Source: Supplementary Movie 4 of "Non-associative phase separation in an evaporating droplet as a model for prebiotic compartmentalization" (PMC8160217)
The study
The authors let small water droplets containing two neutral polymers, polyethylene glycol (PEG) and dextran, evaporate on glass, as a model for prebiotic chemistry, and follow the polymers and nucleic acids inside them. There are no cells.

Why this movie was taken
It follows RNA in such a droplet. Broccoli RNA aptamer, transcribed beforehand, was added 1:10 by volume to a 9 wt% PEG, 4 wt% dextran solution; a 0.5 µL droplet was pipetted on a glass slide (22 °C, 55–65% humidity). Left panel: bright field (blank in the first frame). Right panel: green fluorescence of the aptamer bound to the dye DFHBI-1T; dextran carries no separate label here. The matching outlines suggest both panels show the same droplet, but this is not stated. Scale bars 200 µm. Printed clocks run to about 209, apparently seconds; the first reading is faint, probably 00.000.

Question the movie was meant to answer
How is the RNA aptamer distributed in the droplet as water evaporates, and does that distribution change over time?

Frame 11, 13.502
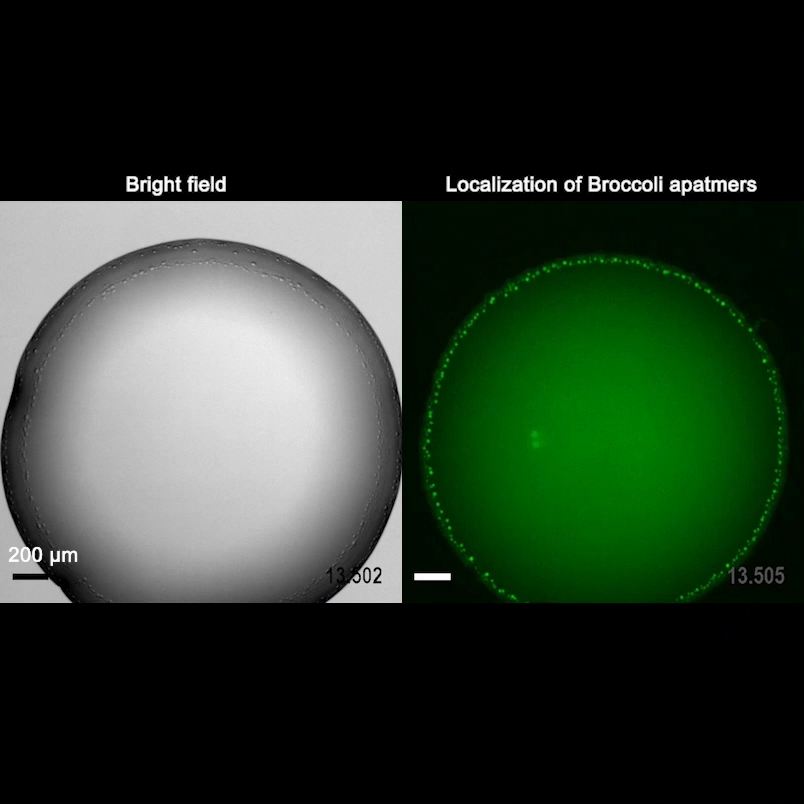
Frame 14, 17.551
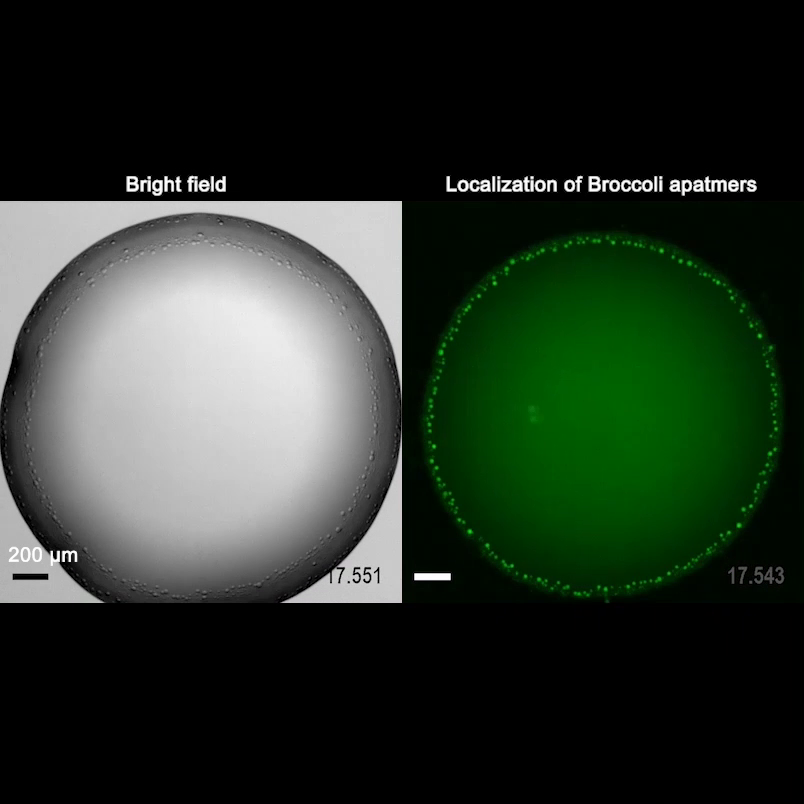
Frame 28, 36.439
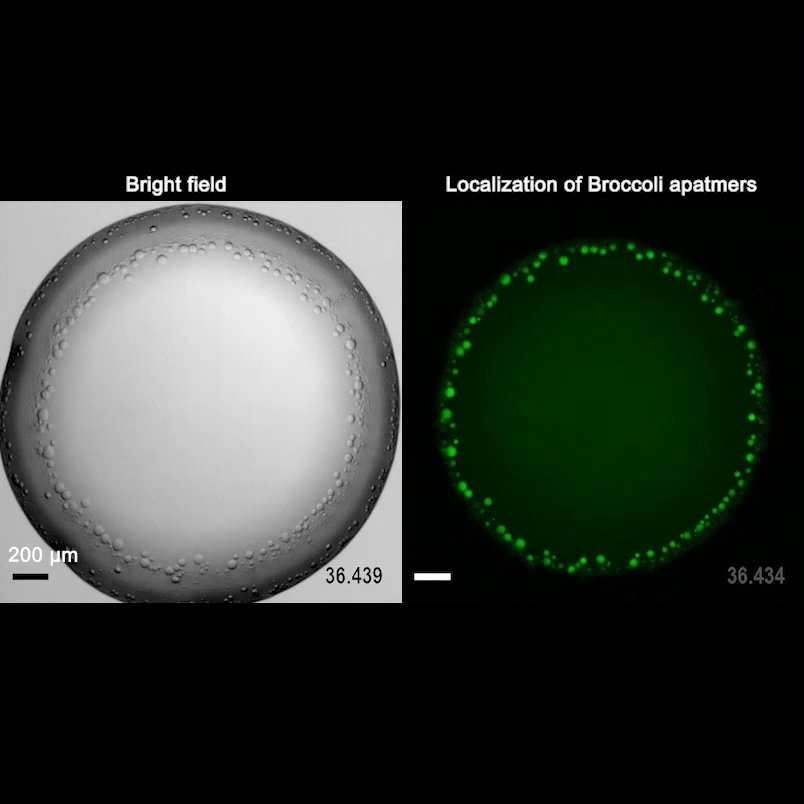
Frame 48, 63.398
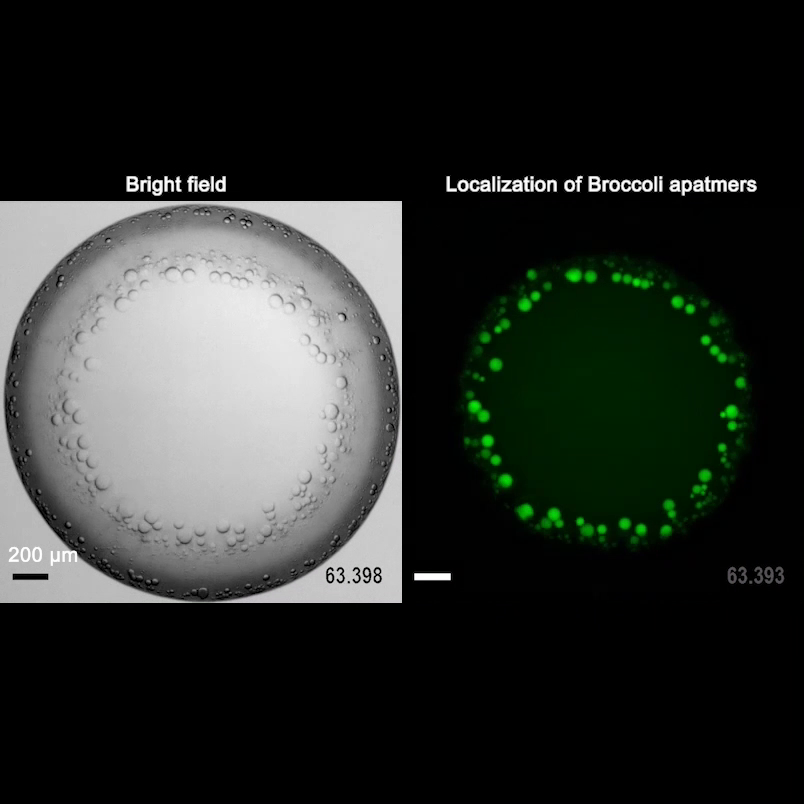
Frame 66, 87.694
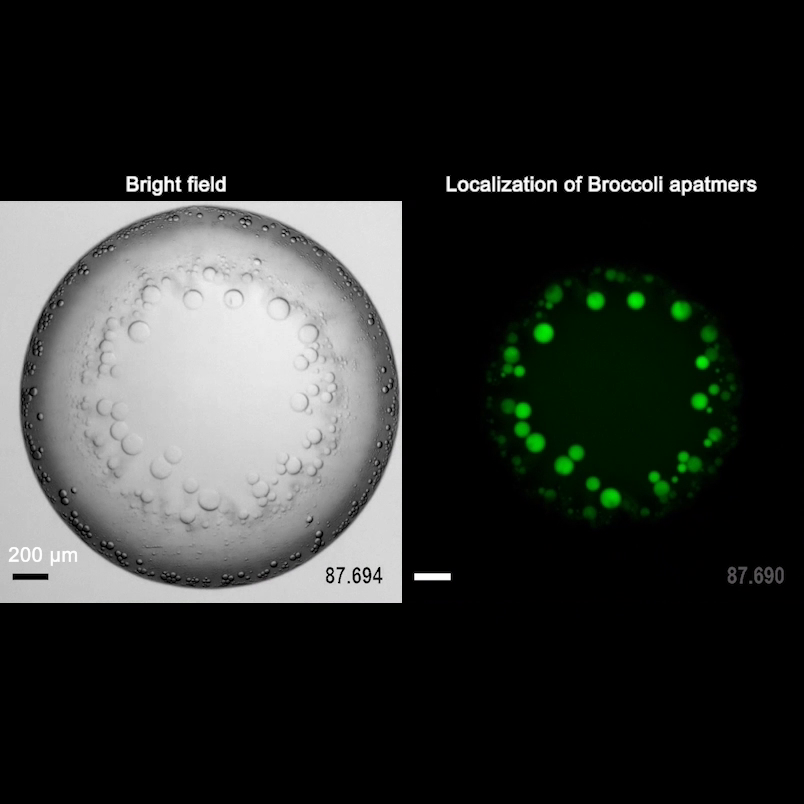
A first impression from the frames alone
Rim bodies resist coarsening and look optically different, as well as lacking aptamer signal. Seen: the rim bodies stay small and become more numerous and crowded through 209 s, often in close pairs or chains, while inner droplets fuse from tens of micrometres to one pool of about 0.7 mm. In bright field the rim bodies look like dark-edged beads with bright centres; the large inner droplets show only thin, faint outlines. They never show aptamer signal. Inference: besides being RNA-poor dextran droplets, they may be gelled or very viscous, held on the glass, or even trapped gas. The sloping drop edge could exaggerate their contrast and thinness could hide their signal, so the difference in material is a guess.

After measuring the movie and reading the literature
Rim beads are liquid but show no aptamer glow
In one drying drop, the small dark beads at the edge merge and drift inward like liquid droplets, rather than behaving as gel or gas, and they show almost no RNA-aptamer glow although similar beads in the DNA experiment contain DNA.

First, what was not tested. I did not compare fusion speed of rim and inner droplets of equal size, which is the test the first reader named, and I did not follow detached beads into the inner droplets. There is one RNA movie.

The first reader saw small, dark-edged beads at the drop's edge that do not join the inner coarsening, look optically different and never glow. Two of these hold with limits and one needs narrowing.

Glow: before the display clips to black, 162 bright-field-picked rim detections in frames 20-40 read within 0.8 grey levels of control spots at the same radius; 8 of 162 stand out. The same measure on inner bodies finds 940 of 956 above 20, with medians above 100. A trace may exist, since beads beat control in 10 of 11 frames. The first half minute cannot be judged because the stage moves.

Optics: dark beads keep their look in bright central liquid, so the sloping edge is not needed. The size of the contrast gap is inflated by how the bodies were selected.

Coarsening: in one 108-degree arc over 11 intervals I count by eye 3-4 merges and 4 inward departures. That rules out a solid gel there. But one cluster touched without fusing for all 11 intervals and another for about 10, and typical rim bead size fell rather than grew. So the rim population does stay small, and slowed fusion from high viscosity remains open.

Identity: rim beads contain FITC-dextran in the three movies with that label, and in the DNA movie 414 of 435 rim detections also carry DNA. Gas is excluded there, and here by analogy. My earlier brightness comparison in that movie was faulty and is withdrawn.

The source paper already calls such rim droplets dextran-rich and pinned by the thinning film, growing by coalescence (Supp. Fig. 1f). Its Supp. Fig. 8 shows the dark rim with RNA. Supp. Fig. 10, opened for this check, shows labelled DNA in rim beads while aptamer glow appears only in inner droplets. The text I read does not remark on this. The nearest other paper opened has dextran at the contact line but no nucleic acid.

Why the aptamer rim is dark is untested. RNA may have been carried inward early, or it may be present but unfolded or without dye. Against simple exclusion, a short covalently labelled RNA lights the rim in Fig. 5c. Labelled RNA and dextran in one drop, with raw images, would decide. Interest stays low because most of this is in print.

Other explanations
Gelled or held on glass: for - two clusters unfused for about 10-11 intervals and a third for about 7; against - 3-4 merges and 4 departures, each within one or two 1.35 s intervals. 0.1 as a general description; hardening after about 180 s untested.
High viscosity that slows but does not stop fusion: fits both the merges and the lingering clusters; needs the untested speed comparison. 0.4.
Trapped gas: against - FITC-dextran in 3 of 3 labelled movies and DNA in 414 of 435 detections. 0.02.
Sloping edge alone gives the dark look: against - dark beads in bright central liquid. 0.1; selection bias remains.
Thinness hides glow at the rim: against - rim beads visible in two other channels; beads about 47 um wide would still read far above 1. 0.05.
Clipping hides signal: excluded as sole cause for frames 20-40 (background 1-4, not zero); not excluded later.

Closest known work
PMC8160217 (source, opened): rim droplets, pinning, coalescence and dextran identity reported; Supp. Figs. 8 and 10 already display the aptamer-dark rim. Left as new: only pointing that out, the numbers, and the departures and lingering contacts of rim beads.
PMC8954583 (passages opened), nearest other paper: drying dextran-PEG drops with dextran domains at the contact line; dilute regime, no nucleic acid.
PMC7483418, PMC10515642 (abstracts only): other drying or phase-separating drops.

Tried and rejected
Movie 3 numbers in my first report are withdrawn: the width estimate was caught by a panel border (constant 179.5 px), mixing rim and inner groups, so 'as bright as inner droplets' is dropped. A second try was distorted by the time stamp and scale bar; a check excludes them, with threshold 6 grey levels and upper part of the drop only. Its inner group mixes streaks and small bodies, so rim-versus-inner brightness is not claimed. Some Movie 3 frames are blended; frames were chosen without screening for this. The earlier glow comparison was circular because inner droplets were picked by glow; replaced by a check. Of the 60 printed detached detections 4 had nearby glow of 26-40, at the inner boundary. Detached detections are not counted as events. Shift registration was poor before frame 17 and uncertain after 100. Checks: detectors that failed.

